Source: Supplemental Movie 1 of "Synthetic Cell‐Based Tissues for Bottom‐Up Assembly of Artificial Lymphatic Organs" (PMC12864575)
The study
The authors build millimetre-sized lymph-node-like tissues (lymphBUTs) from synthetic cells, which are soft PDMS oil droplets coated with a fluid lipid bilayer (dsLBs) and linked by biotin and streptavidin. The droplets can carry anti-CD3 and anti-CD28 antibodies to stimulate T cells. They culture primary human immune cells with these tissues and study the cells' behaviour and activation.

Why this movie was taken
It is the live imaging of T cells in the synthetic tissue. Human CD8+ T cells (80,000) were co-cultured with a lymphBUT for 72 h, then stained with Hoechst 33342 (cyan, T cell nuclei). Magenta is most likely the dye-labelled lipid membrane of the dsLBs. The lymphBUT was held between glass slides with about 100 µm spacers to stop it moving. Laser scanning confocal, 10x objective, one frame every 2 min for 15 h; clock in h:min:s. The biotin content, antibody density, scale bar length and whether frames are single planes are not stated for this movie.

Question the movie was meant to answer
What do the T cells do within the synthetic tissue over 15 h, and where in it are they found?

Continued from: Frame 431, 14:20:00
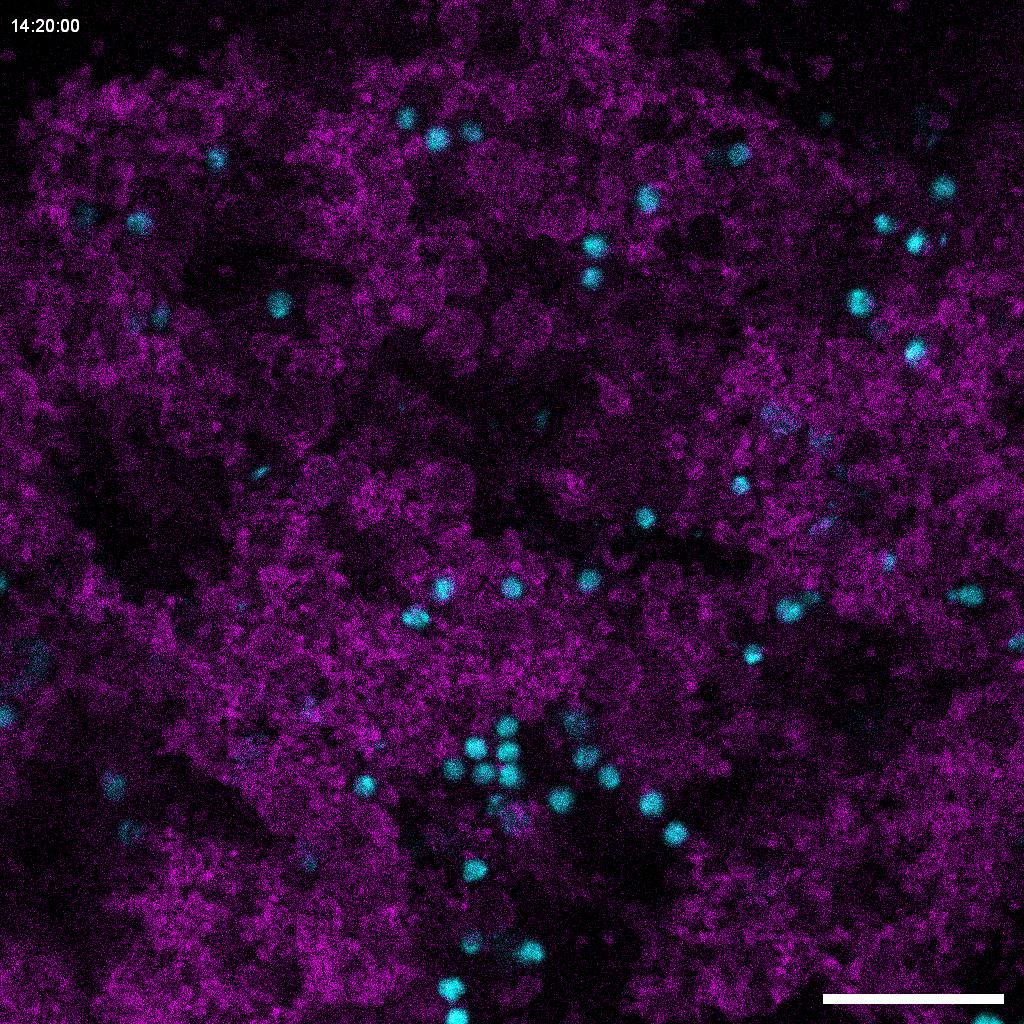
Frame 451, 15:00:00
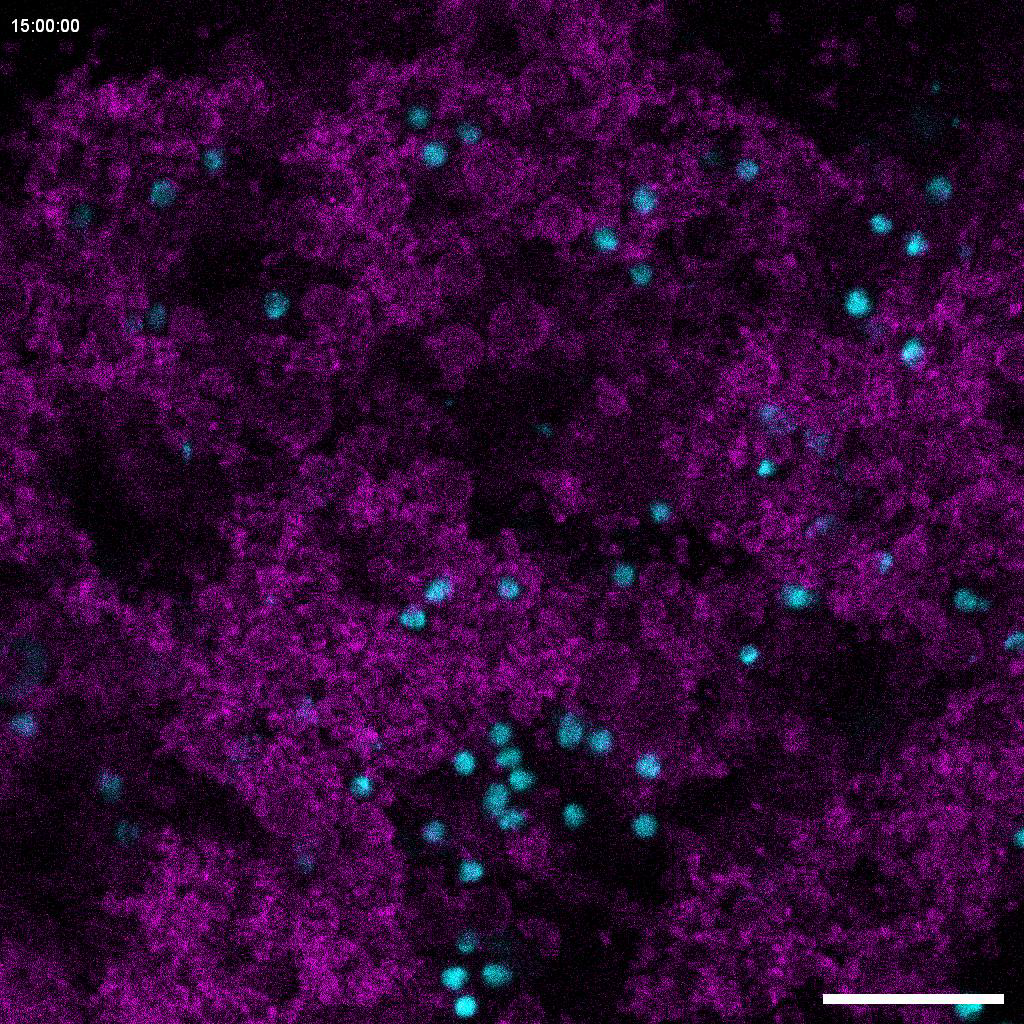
The T cells' tight knot proves short-lived, so I read too much into its packing. By 14:34 it has opened: the cell on its left flank descends about three nuclear diameters, others slip below, and only the upright three keep close spacing. This again suggests a small, possibly adherent core with loosely attached visitors. The right-hand companions draw in by 14:40, then part, two ending well apart.

Contacts form elsewhere too. A cell at the bottom of the gap moves down to sit close beside two others, while the touching upper central pair separates. A small bright body in the left gap, perhaps a cell fragment, shifts over three diameters, as far as whole cells travel, so passive motion is enough to move them.

Over 15 h, free T cells mostly occupy droplet-poor spaces and their borders, wandering without a lasting direction and meeting repeatedly. Some stop for good, such as the upper trio and the cell at the lower left of the gap, joining stayers such as the held three. The droplet scaffold persists. I have seen no division, but nuclei alone cannot reveal activation.

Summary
The droplets form a porous scaffold, bonded by biotin-streptavidin, in which CD8+ T cells wander, stop or meet. After 72 h together (0:00), T cells already lie throughout it. By 0:12 they divide into movers, mainly in droplet-poor spaces, and stayers; about a dozen bright nuclei keep nearly the same place to 15:00. Movers follow a random walk, typically about 1.8 nuclear diameters in 30 min, with no memory of direction between 2 min steps; even runs of six to eight diameters are no longer than chance allows. A slight shared upward drift appears mainly between 1:24 and 2:52. Most contacts are brief: by 4:26 several new pairs have parted. Some last. In the lower gap, visitors come and go around two fixed cells; at its rim a small core keeps close spacing from about 5:02 and turns together through 12:26, while a tight knot at 14:20 opens by 14:34. Wanderers are also captured: an upper cell stops by about 0:50, another joins it in a trio by 7:08, and others stop after 5:20 and 8:24. Wide wanderers fall from about half of the tracked nuclei before 4:30 to about a third after 9:00. Holding is reversible, since one cell works loose from the held row at about 1:30 and moves off after 6:48. The scaffold barely rearranges, and I saw no division.

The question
The movie answers this partly. Location is clear within this field: T cells occupy droplet-poor spaces, their borders and droplet-rich regions, with the largest gathering in the lower gap at both 0:00 and 15:00. Some also reach or cross the tissue edge (5:50 to 7:18). Behaviour is clear at the level of position: some cells wander, others stay, some switch, and many meet and part (compare 0:00, 1:24, 5:02, 8:38 and 15:00). Whether the wandering is active is not shown. If nuclei are about 7 µm, isolated movers spread at roughly 1.4 µm²/min, a range that passive diffusion of a cell-sized sphere near a surface could explain, and far below the roughly 19 measured for T cells in lymph nodes, which also keep their direction (PMC4798282). Crawling that turns within 2 min is not excluded. Nuclei cannot show crawling shape, droplet contact or activation, and depth is uncertain. With no antibody-free comparison here, the movie cannot show that antibodies hold the stayers.

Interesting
1. A small core of T cells moves as a unit while its neighbours exchange (5:02, 8:38, 12:26), and nuclei about one diameter apart move together more than farther ones do. Homotypic adhesion could explain it, as activated CD8+ T cells aggregate through LFA-1 and ICAM-1 in mouse tumours (PMC6143661); a shared moving surface is the alternative. Moderate confidence. Test with membrane-labelled cells in 3D and LFA-1 blockade.

2. Movement here may be largely passive, with sticking as the main cellular event. Some long-term stayers sit where droplets look sparse, including near the upper-right edge (0:00 to 15:00), so wedging may not explain them all; they could be bound to droplets above or below, stuck to glass, or dead. Confident that steps are memoryless and that stayers stay, unsure why. Test with fixed cells or cell-sized beads, faster frames, a viability dye, z-stacks, and droplets with and without anti-CD3.

3. No division appeared in 15 h, and the number of nuclei in view did not rise, although activated CD8+ T cells at this stage often divide within such a period. Stimulation may be weak, division may have slowed, or Hoechst and repeated illumination may suppress it; in other cell types, as little as 57 nM Hoechst slows proliferation (PMC11468280). Low confidence, since mitosis could be missed at this resolution. Test with a division-tracking dye, EdU and unilluminated controls.

